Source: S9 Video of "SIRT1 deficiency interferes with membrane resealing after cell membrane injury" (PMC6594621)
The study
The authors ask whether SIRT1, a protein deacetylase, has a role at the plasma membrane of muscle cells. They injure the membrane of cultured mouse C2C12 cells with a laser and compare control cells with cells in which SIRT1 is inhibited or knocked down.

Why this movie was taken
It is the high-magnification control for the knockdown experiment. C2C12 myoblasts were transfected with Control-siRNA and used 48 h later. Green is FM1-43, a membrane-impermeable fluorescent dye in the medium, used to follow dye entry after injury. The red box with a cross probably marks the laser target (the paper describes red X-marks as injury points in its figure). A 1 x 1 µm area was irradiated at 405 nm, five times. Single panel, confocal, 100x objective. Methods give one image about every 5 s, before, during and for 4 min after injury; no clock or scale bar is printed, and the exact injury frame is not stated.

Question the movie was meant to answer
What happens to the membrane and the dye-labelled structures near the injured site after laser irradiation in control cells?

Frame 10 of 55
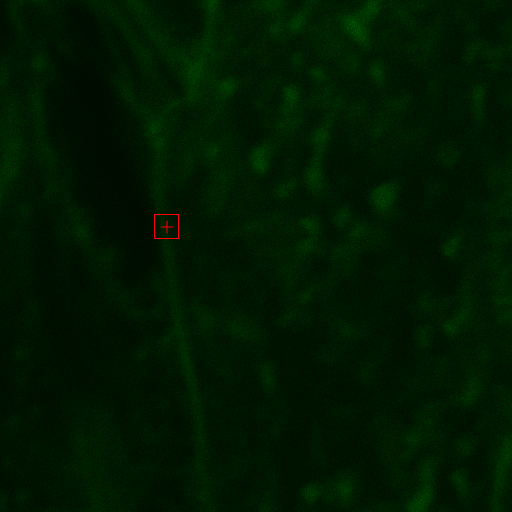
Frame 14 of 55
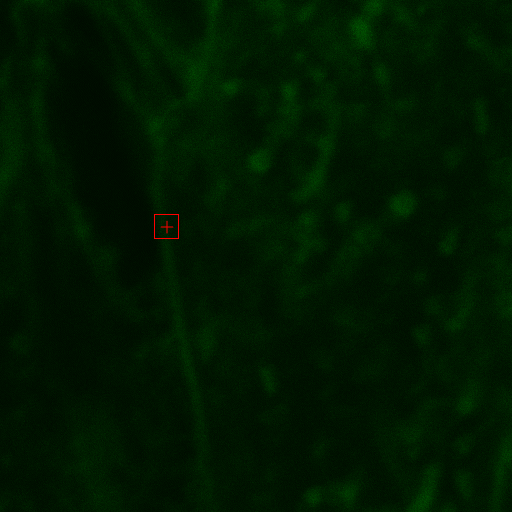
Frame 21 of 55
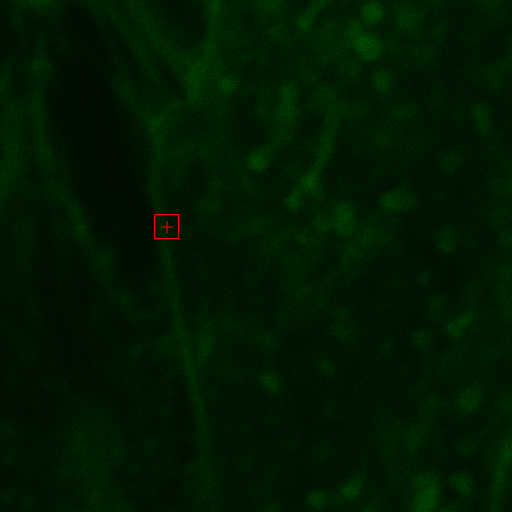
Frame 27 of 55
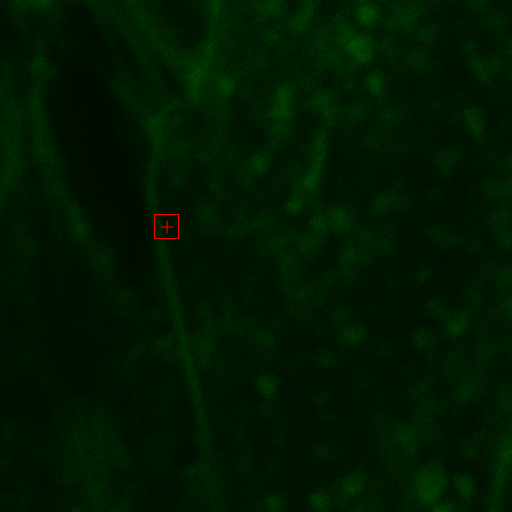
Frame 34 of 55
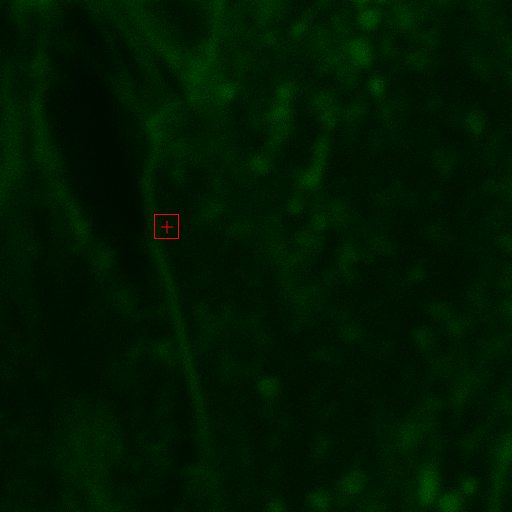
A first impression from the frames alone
A slow, pinned membrane bulge grows for minutes after dye gain has stopped. Frames show: the edge bows from about frame 10, swells faster around frames 42-50, and ends as a smooth arc about 1.5 µm out between nearly fixed shoulders 5-6 µm apart (if the mark spans 1 µm). FM1-43 signal inside stopped rising near frame 14. Established: ordinary blebs expand within tens of seconds, so minutes of growth are unusual. Inference: the membrane may reseal quickly while the cortex below it fails progressively, making seal and cortical recovery separable steps. Slow protrusion or delayed osmotic swelling is also possible.

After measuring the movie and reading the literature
Injured muscle-cell edge bulges in steps after dye uptake
In one control muscle cell, the edge hit by a laser bulged out about 1.4 micrometres over four minutes, mostly after measured dye uptake had levelled off and partly in one quick 15-second jump; the paper itself reports the bulge but not this timing, and the timing was not seen in the other control movie.

First, what is missing. No actin, cortex or membrane-anchored marker, calcium-free sham or Z-stack exists for this experiment, and the one comparable control movie did not repeat the timing. So the cause is untested, and what follows describes one cell (1 of 2 high-power controls).

The bulge is real, but it is the paper's own headline control result, and the first reader's timing needs correcting.

I traced the cell edge in all 55 frames. It was still in frames 1-5 and began to bow at frame 6, when all four high-power movies show the injury step in dye. Bowing therefore starts with the injury, not at frame 10. Displacement crept to 0.22 µm at frame 14, 0.32 at frame 22 and 0.60 at frame 40. It then rose from 0.94 to 1.40 µm between frames 47 and 50, nominally 15 seconds, and stopped. This jump was confined to the lower flank. The unirradiated part of the same edge moved slightly inward and stayed equally sharp, which argues against drift or a focus jump. The shoulders were nearly, not fully, fixed.

Dye near the wound levelled off by frames 8-14, but the wider field rose until frames 19-22. About four fifths of the movement came after that. The gain was only about 5%, and membrane signal faded later, so slow entry hidden by bleaching cannot be excluded. The paper's average control dye curve keeps rising slowly (Fig 3j).

The other high-power control, S3, kept gaining dye and showed only a diffuse convexity. In the two SIRT1-inhibited or knockdown cells the edge retracted.

The paper states that control cells form a large convex membrane, cites this movie, shows apparently this cell in Fig 3l and plots positions at four minutes. It reads the convexity as a patch of fused vesicles. Here I see no dye-labelled vesicles gathering directly beneath the bulge, whereas they are plain in S3; unlabelled vesicles are not excluded.

I favour a bleb-like bulge over a laser-weakened patch, widening gradually and then by one local detachment. Bleb modelling describes progressive detachment and a rapid phase of 10-20 seconds, which fits the final step but not the slow minutes before it. A review already covers blebbing, cortex rebuilding and post-resealing protrusions, so separable steps are not a new idea. Only the kinetics in one cell are left as new.

A side point: the '120 sec' panel of Fig 3l looks by eye more like frames 43-46 than 23-28.

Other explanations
1. Authors' account: vesicles aggregate, fuse and form a convex patch. About 0.18. For: contour grows 11%, which needs added or unfolded membrane; group difference in Fig 3f,m. Against in this movie: no dye-vesicle enrichment just under the bulge at six sampled frames (inside profile about 20-24 beyond the ridge, like the control edge). A vesicle does lie about 40 px inside near f32-f50, and unlabelled vesicles would be missed. 
2. Actin-driven protrusion or ruffle, including actin-rich protrusions after resealing (reviewed in PMC8509258). About 0.15. For: slow phase of 1-9 nm/s. Against: smooth arc and a sudden local jump; no actin probe. 
3. Local osmotic swelling or unfolding of slack membrane. About 0.1. For: gradual filling. Against: the rest of the edge does not move outward; osmolarity not manipulated. 
4. Focus or tilt change of a curved edge. About 0.05. Against: control-ridge width constant, neighbour still. For: the bulge ridge broadens at the end. 
5. Spontaneous edge movement unrelated to the laser. About 0.02, since onset coincides with f6 at the mark; there is no unirradiated movie to test it.

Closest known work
Nearest: PMC6594621 (opened), the source: same movie, bulge reported, plotted and read as a vesicle patch. Left as new: only the kinetics in one cell (onset at f6, slow growth, late local step, mostly after the dye plateau). 
PMC5709380 (opened, passages): blebs grow by progressive membrane-cortex detachment, rapid blebbing about 10-20 s; not a repair assay and no minutes-long phase. 
PMC8509258 (opened, passages; review): blebbing-mediated repair, actin loss after calcium entry, blebs as a step before cortical actin regeneration, actin-rich protrusions after resealing. Already treats resealing and cortex restoration as separate, so that idea is not new. 
PMC7565960 (opened, passages): laser injury with FM1-43 in muscle cells; blebbing named as an annexin-linked repair response; no bulge kinetics in the passages read. 
PMC10831942 (opened, searched for bleb/bulge/protrusion/swelling): C2C12 laser lesions; no matching bulge description found. 
Abstracts only: PMC6223217 (resealing, closing, cortex remodelling as steps), PMC7817837, PMC6056535.

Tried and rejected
Whole-field drift and focus jump (registration, ridge widths): rejected as the main cause, although registration of the lower field wandered by several px, probably because vesicles move there. Spliced or repeated frames: none. Vesicle build-up directly under the bulge: not seen in inside profiles, while build-up by the wound is obvious in S3, so FM1-43 can show it. Repeat in S3: came out against. Low-power movies: too coarse. Kymograph directions in S3/S4/S10 were set by eye, so those displacements are approximate. Not run: bleaching correction of dye, and pixel matching of Fig 3l to frames (figure file not available in the sandbox).

